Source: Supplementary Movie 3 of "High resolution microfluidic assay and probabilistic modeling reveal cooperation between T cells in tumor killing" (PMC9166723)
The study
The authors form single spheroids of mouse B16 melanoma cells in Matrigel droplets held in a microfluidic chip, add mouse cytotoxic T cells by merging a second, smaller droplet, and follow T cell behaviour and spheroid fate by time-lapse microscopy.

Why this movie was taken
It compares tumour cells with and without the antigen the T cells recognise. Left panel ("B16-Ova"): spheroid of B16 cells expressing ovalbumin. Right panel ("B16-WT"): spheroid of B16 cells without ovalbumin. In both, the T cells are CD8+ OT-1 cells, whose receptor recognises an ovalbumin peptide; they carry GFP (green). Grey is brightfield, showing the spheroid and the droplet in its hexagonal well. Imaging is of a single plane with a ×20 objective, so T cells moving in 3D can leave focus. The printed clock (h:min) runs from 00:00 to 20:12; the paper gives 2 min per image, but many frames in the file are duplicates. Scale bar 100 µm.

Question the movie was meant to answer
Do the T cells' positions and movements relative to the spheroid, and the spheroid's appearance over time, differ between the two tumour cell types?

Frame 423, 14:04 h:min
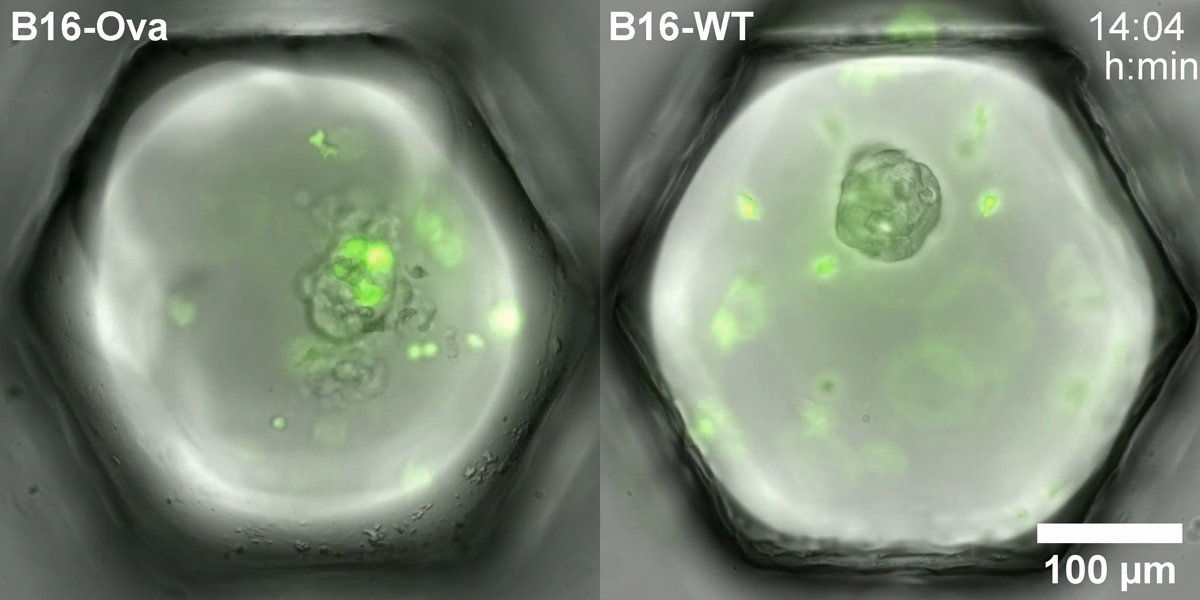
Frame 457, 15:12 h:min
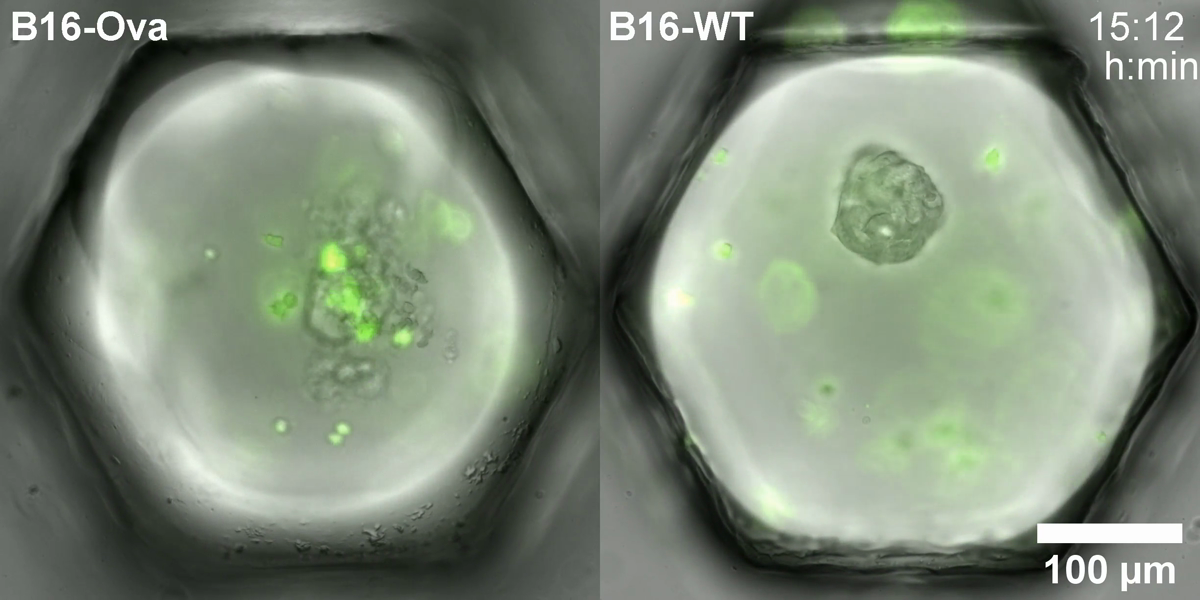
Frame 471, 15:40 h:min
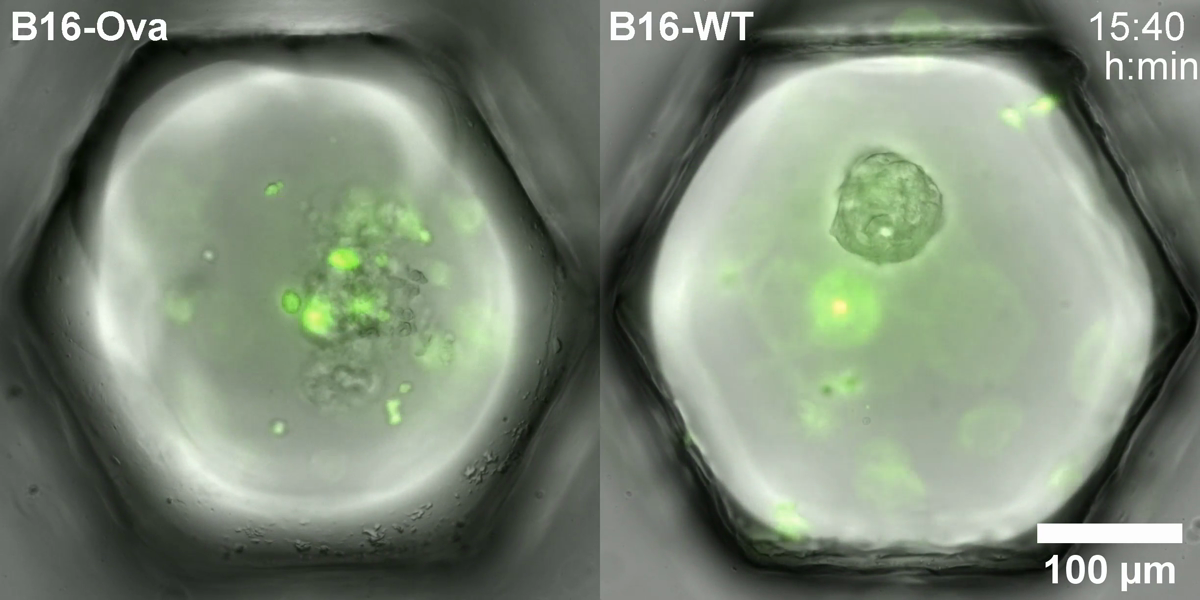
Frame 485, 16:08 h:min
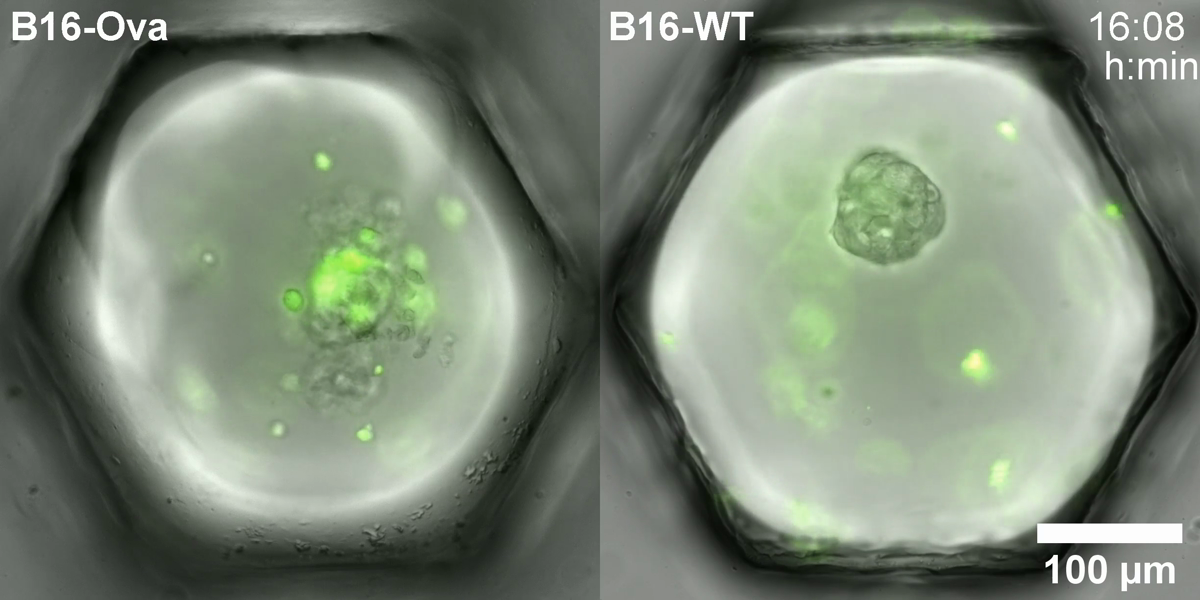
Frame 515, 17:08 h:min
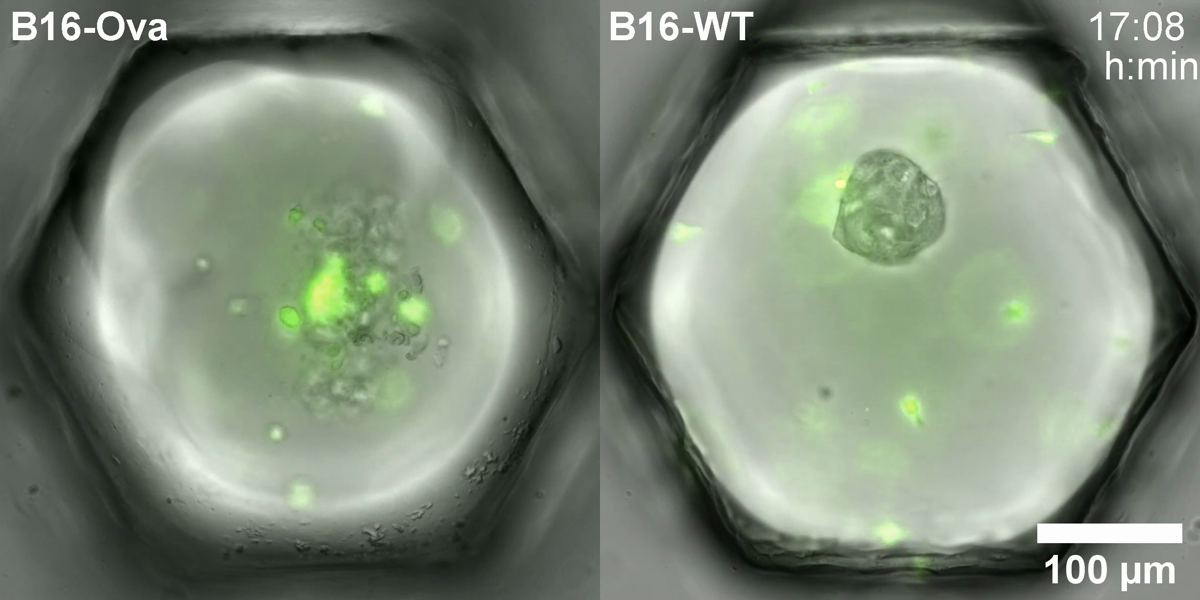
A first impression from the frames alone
Stationary T cells lose GFP while their bodies stay in place: probable T cell death in the killing droplet. Seen: one small round GFP-positive body keeps almost the same place in the gel from about 12:40. It is still GFP-positive at 18:36. By 19:04 it is a grey body without clear GFP at nearly the same spot, and it stays so to 20:12. A larger, brighter T cell lies roughly 15-25 µm away at 18:28-18:36, just before the loss, with no visible contact. A second fixed body on the other side of the tumour fades from weak GFP (about 15:00) to grey (about 17:00-19:36). Established: cytosolic GFP leaks out when a cell's membrane fails, while a brightfield ghost can remain. Inference: these T cells died, through activation-induced death, exhaustion of survival signals, or fratricide after acquiring tumour peptide-MHC. The notes follow tumour death but do not report this T cell loss.

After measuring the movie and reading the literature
Still T cells probably die, with or without antigen
A few still T cells lose their green protein while a grey body stays behind, which probably means they died, and because this also happens beside tumours the T cells cannot recognise, the movie gives no evidence that killing the tumour is the cause.

What could not be tested comes first: these files hold no membrane dye in this experiment, no z-stack and no usable T cell death rate, so cause is untested and death itself is inferred. The one available control, the B16-WT panel, came out against a killing-specific cause.

In the B16-Ova droplet a motile GFP-positive T cell enters the gel below the tumour at frames 359-361, rounds up, and by about frame 401 is a small still sphere. It keeps its GFP, slowly dimming, for about five hours. Between frames 559 and 561, one 4-minute step near 18:40, its GFP falls from 23 to 3 units above its surroundings while the brightfield body stays. Panel background and the brightest OVA cells do not dim, so bleaching does not explain the step. Its rim widens before and after the step, which could be swelling or slow defocus. A second body loses a weaker signal over about half an hour (451-467) and stays grey; defocus is possible there. So the observation is confirmed in 2 of 2 bodies, step-like in 1.

Rounding, then sudden loss of cytosolic GFP with the body kept, is what established biology expects of a dying cell losing membrane integrity. But the WT droplet, where no tumour is killed, has 3 similar bodies: one falls from 62 to -1 in one step (209-211), one from 35 to 3 over 319-325, and one, still from the first frame, fades slowly and is partly obscured. Two of these ghosts are dark rather than pale, and other still WT cells keep GFP for hours, so the match is not perfect. An extra loss caused by killing is neither shown nor excluded. Fratricide has no visible contact at the loss to support it.

One cell in Movie 5 gives separate support. A still GFP-positive cell in the gel rises from about 3 to 47 units of caspase-3/7 signal between roughly 9 and 14 h, while brighter T cells clear of debris read near zero. Its final dimming is defocus. GFP loss with a ghost was found in none of the 4 other movies; only Movie 1 was a fair place to look, and weakly.

The source figures, passages and supplement examined report no T cell death, and no death step was found in its model. T cell apoptosis in time-lapse co-culture is already known (PMC4288473). What remains is a modest caution from about six cells: effector number may fall during a run, with or without antigen.

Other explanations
Activation-induced death or death after killing: for, both OVA losses come late, during killing. Against, 3 similar WT losses with no fragmentation; neither OVA body was traced back to the spheroid. As an added contribution in OVA it is untested, because no rate per T cell was measured. 0.2.
Fratricide after acquiring tumour peptide-MHC: for, a T cell is near body 1 at 549-559, and WT body A is crossed by motile T cells around its loss (though WT has no ovalbumin to acquire). Against, no clear contact at body 1's loss, it had been still for more than 5 h, and earlier near passes did nothing; WT B shows no clear neighbour at 205-213. 0.04.
Defocus or substitution: for, single plane, body 2 fades gradually, rims enlarge. Against for body 1, position and brightfield contrast are continuous across the one-step drop. 0.07 for body 1, 0.25 for body 2.
Bleaching: may contribute to body 1's slow decline and to WT A's; cannot make a one-step loss. Below 0.02 for the step.
Handling or culture stress (merging, loss of IL-2, nutrients, light): one form of the best explanation; fits WT, but no specific stress was tested.

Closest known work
PMC4288473 (opened; meeting abstract): nearest. Time-lapse in nanowells shows CAR T cells undergoing apoptosis after killing (50% of single-target killers, 28% of serial killers; 256 and 396 min). Same: T cell death seen by time-lapse in small co-cultures. Differs: CAR T cells with counted target contacts. Left as new: only a handful of OT-1 cases in Matrigel droplets, including 3 without antigen, unremarked in the source.
PMC9313125 (abstract opening only): trogocytosis and fratricide in MSLN CAR T cells; rival mechanism, not shown here.
PMC4324967 (abstract opening only): after melanoma membrane transfer, CD8 T cells present peptide to sister T cells; background to that rival.
PMC10384826 (abstract opening only): CTL control of B16 cells in collagen-fibrin gels; similar system.
PMC9166723 (source, opened in passages): no T cell death reported.

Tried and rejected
A pixelwise step-down detector gave far too many hits from moving T cells and was dropped. Stationary-blob tracking, checked by eye, recovered body 1 and WT B and C but not body 2, so it undercounts and no rate per T cell is given. A third round body beside the OVA tumour (about 310,310) stays GFP+. WT (974,539) loses GFP between 187 and 189 at the well edge with no visible ghost; not counted. WT (880,458) fades with no clear ghost; not counted. Movie 5 cell's fall at frames 30-32 rejected as lysis, since GFP, caspase and phase blur together. First Movie 1 search picked up labels and well edges; repeated with these masked.

